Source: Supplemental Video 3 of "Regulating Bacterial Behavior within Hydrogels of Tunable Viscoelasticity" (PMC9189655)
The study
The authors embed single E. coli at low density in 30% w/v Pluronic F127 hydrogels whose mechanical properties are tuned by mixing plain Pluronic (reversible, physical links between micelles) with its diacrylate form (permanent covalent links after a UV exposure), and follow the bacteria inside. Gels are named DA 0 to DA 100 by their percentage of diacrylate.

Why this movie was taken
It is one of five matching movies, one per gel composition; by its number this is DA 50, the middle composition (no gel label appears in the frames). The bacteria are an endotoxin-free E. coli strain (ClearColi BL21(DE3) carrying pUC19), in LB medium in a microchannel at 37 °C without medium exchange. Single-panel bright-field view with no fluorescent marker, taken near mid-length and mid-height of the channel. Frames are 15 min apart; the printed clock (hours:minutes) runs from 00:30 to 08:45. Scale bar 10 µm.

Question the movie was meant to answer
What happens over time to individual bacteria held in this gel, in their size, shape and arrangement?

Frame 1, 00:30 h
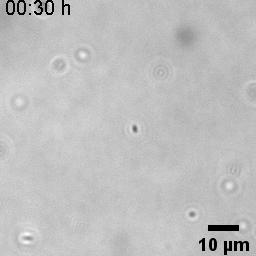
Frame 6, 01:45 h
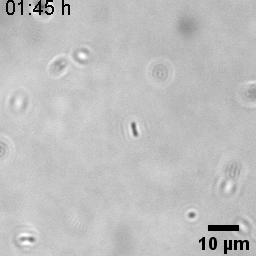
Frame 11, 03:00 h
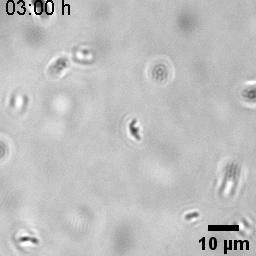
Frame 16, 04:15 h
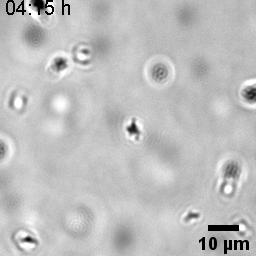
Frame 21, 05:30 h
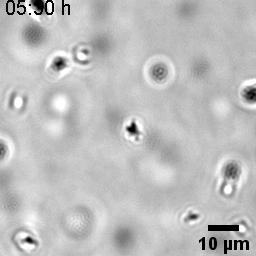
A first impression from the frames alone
Four differently oriented lineages may fold at nearly the same time; the lower-right 'tipping' may be the same buckling seen end-on. Seen: the central rod changes from smoothly bowed (02:15) to kinked (02:30). The lower-left body bends in the same window. The left member of the upper-left pair becomes bean-shaped at about 02:15-02:30. The lower-right spot, compact for almost two hours, becomes an in-plane rod between 02:15 and 02:45. My notes treated the lower-right lineage as tipping and then buckling about an hour late. Inference: if its founder stood along the viewing axis, sideways folding of a vertical pair or chain at its septum would look like a spot suddenly becoming a rod. That would remove the apparent one-hour delay, and its 03:30 kink would be a second fold. Folding would then follow a shared growth or division clock after a common lag rather than local gel differences. Tilting of an undivided rod remains possible.

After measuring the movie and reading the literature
Trapped bacteria: shared folding time not shown
Of four bacterial lineages said to fold together in one gel movie, only two clearly bend at that time, and the spot that turns into a rod is somewhat better explained as a tilted, late-growing rod than as a fold seen end-on.

A rod-shaped bacterium growing inside a stiff gel makes a chain, and the chain eventually folds. The first reader suggested that four lineages here fold together, and that a spot at lower right, which becomes a rod, is the same fold seen end-on. The decisive test, 3D imaging with a septum label, cannot be run on these movies.

Two of the four named lineages clearly bend at 02:15-02:30. The central chain reaches about 6.9 µm at 02:15 and is kinked at 02:30. The upper-left lineage is bean-shaped by then, by eye and out of focus. The lower-left body is bent, but its halo prevents a fold time. The lower-right spot becomes a rod between 02:15 and 03:00 and kinks at 03:15-03:30. Two other blurred bodies begin to contract between about 02:45 and 03:30, by eye.

A single end-on fold fits the lower-right spot poorly. It lengthens equally to both sides, its centre staying within about 0.5 px, and beforehand its peak is no darker than one cell layer. The central fold seen from its end would spread less. A symmetric S-fold, or tipping, remains possible.

I prefer a short, tilted, late-growing rod, at about 55%. Its blur-corrected projected length grows 1.26-fold per frame over frames 6-12, near the central chain's 1.20, and its darkness trails the central lineage's by about six frames. The later kink would be its first fold, so the one-hour delay would be real.

Several measurements count against this. Frames 8-10 lengthen about 1.4-fold per frame, and spots in DA 25 and DA 100 also lengthen faster than steady growth at first, so some rotation may be real. Darkness rises 1.39-fold over frames 1-5 while projected length barely changes. Defocused darkness is not mass: whole-aperture darkness is negative until frame 11.

The spot-to-rod change occurs in two of four other movies. In DA 25 the rod grows on, apparently straight, from 02:15-02:30, before the paper's marked fold at 03:45. In DA 100 it collapses by 02:45. So, in one of two control spots, it happened without an evident fold.

The paper already reports chain buckling, z buckling seen as contrast, and first-fold times; Fig. S5 marks the central fold in this field. Fig. 2d spans about 1.25-3.0 h for nine DA 50 colonies over three experiments, though differences between experiments may contribute. A shared clock is untested: similar lag and growth alone would give rough synchrony.

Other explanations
A. Single sideways V-fold of a vertical pair at its septum (the reader's version): about 10%. For: abrupt at f9-f10, near the central fold. Against: one hinge pushed sideways should move the centre by a few px, observed within about 0.5 px; no stacked-cell darkness beforehand.
B. Symmetric S-fold or sideways separation in a near-vertical chain: about 15%. For: the central chain makes an S without moving its centre, so the symmetry test cannot exclude it; two lobes; faster growth at f8-f10. Against: the one central fold, seen end-on, would widen only 5.6, 6.9, 6.7, 7.5, 9.4 px over f8-f12, against 6.5, 7.6, 10.9, 12.4, 14.0 px here.
C. Tipping of a near-vertical rod: about 15%. For: straight, symmetric, constant axis (-77 to -73 degrees over f8-f12); excess lengthening here and in both control spots. Against: the ends must sweep microns through crosslinked gel (inference).
Remainder: other or mixed.
D. Shared growth or division clock (the wider claim): not tested. No septum or division is scored. Similar lag and growth rate alone would give rough synchrony. The paper's nine DA 50 colonies span about 1.25-3.0 h (my reading), pooled over three experiments; four random draws from these fall within 0.5 h in 9% of cases, but these four were chosen after viewing, so this is no test.

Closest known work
Nearest: PMC9189655 (source; opened by passages). Same: this central fold, chain buckling, buckling in z, fold-time spread per gel. Left over: only the unremarked lower-right spot-to-rod change, whose cause is undecided.
PMC13506060 (opened by passages): E. coli chains in a liquid crystal buckle beyond a critical length. Differs: nematic fluid, critical length about 200 µm.
PMC4208374 (opened by passages): E. coli microcolonies under agarose escape from 2D to 3D, with Euler buckling among the triggers. Differs: many-cell colonies at a surface.
PMC2818839 (opened by passages): E. coli daughters slide side by side on agar after first division (95.2% of 83), rarely on hyaluronic acid gel. Differs: on a surface, not embedded.
PMC12152833 (opened, term search only, no match for buckl/chain).

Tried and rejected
Lower-left curvature fit: halo-dominated, no usable fold time. Whole-aperture net darkness as a mass proxy: negative for the lower-right spot until f11. First crops of out-of-focus lineages and other movies were mis-centred and redone. Constant tilt with the central lineage's own lengths: needs about 40 px of unfolded chain by f12. Constant-tilt growth alone: exceeded at f8-f10 here and in both control spots. Synchrony statistic: lineages chosen after viewing, so the 9% figure is not a test.

